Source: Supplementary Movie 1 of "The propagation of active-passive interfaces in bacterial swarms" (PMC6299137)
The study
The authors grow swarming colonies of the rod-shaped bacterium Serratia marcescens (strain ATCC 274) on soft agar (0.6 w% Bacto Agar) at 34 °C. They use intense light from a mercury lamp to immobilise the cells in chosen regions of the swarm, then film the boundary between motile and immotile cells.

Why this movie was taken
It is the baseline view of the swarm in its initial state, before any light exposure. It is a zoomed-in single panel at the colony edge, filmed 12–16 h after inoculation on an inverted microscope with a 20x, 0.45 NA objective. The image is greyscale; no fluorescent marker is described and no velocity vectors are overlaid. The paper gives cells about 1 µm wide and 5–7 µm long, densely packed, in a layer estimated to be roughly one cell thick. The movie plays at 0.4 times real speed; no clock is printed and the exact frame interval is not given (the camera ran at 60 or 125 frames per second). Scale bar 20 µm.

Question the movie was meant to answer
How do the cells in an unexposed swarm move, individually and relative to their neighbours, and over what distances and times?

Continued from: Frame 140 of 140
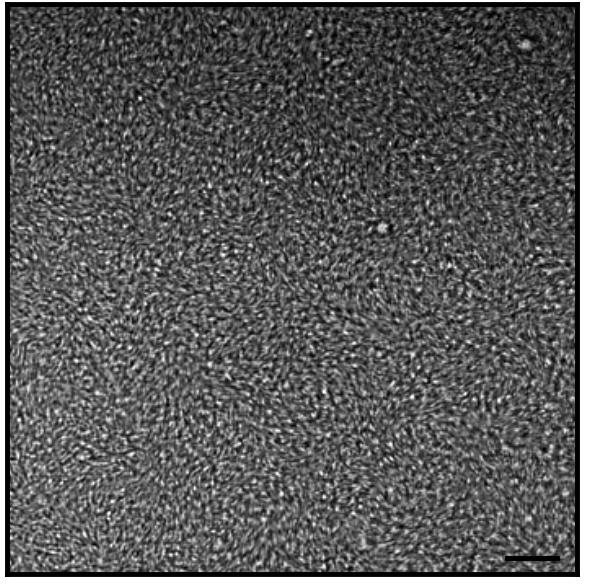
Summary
*Serratia marcescens* swarm cells share a thin fluid film and push against one another and the liquid. From other work, flagellar thrust, collisions and fluid drag together produce brief jets and whirls. The layer stays packed throughout the movie, about 2.3 s if frames are 1/60 s apart (half that at 125 frames per second).

Groups of cells move at about 0.8 µm per frame, near 50 µm/s, in directions that cancel across the field. Rods align over roughly 10-30 µm, and a patch mostly dissolves within about 0.1 s. Whirls 40-50 µm across turn for longer: one above the centre runs from the start to about frame 36, and one in the lower right turns clearly from about frame 48 to 64. A 60-80 µm column at frames 70-73 forms where the flow pulls cells apart lengthwise, and it breaks up by frame 77 as that stretch fades.

A bright body, probably a cell cluster, can be followed throughout. It reverses near frames 15-24, travels mainly away from the top edge, rushes near frames 71-75, lags around frames 80-86, turns right by frame 99 and creeps from frame 123. Its neighbours share its heading almost everywhere. A second body drifts near the right edge from frame 75, and a third rushes in around frames 126-129. No lasting immobile region appears.

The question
The movie answers much of it. Neighbouring cells share velocity over about 10-15 µm, and the correlation is lost near 20 µm and reversed near 30 µm, as expected of whirls side by side. At a fixed place the velocity persists about 8-9 frames (0.15 s) and rod orientation about 4-5 frames (under 0.1 s). No direction dominates the field. Whirls about 20 µm in size are known in drops of this species [PMC3869797]. Bodies 85-100 µm apart move independently (frames 108-113, 126-140).

Individual cells could not be followed, so their speeds relative to neighbours remain unmeasured. Absolute times depend on the unstated frame interval; 1/60 s fits better than 1/125 s, because the study's companion flow movie uses a scale of 0-50 µm/s.

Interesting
1. Flow outlasts alignment. Nested arcs of rods are clear for only a few frames (around 36, 60-61, 113), yet the whirls they trace keep turning for 15 frames or more. Rods tend to lie along the flow where both are strong. Confidence is moderate to high for these whirls. Sparse fluorescent cells in the same swarm would show whether single rods leave the whirl or only tilt within it.

2. The bright body is mostly a passenger, but not a perfect one. Cells just around it share its heading, typically within about 15 degrees, yet it moves at about twice their pace near frames 71-75 and lags at frames 32-36 and 80-84. Narrow jets and drag on the agar could explain this, or the cluster may hold motile cells. Confidence is moderate. Passive beads of the same size beside clusters of labelled non-flagellated mutants would test it. Labelled single cells in swarms of this species make long, persistent runs [PMC4598630], which this body does not match or exclude over 2 s.

3. The stretched column suggests that flow aligns rods and not only the reverse: the pull is present at frame 68, before the rods line up, and it reverses by frame 80, after they scatter. Confidence is low to moderate, from one event. Measuring strain and orientation together over many such columns would show which leads.

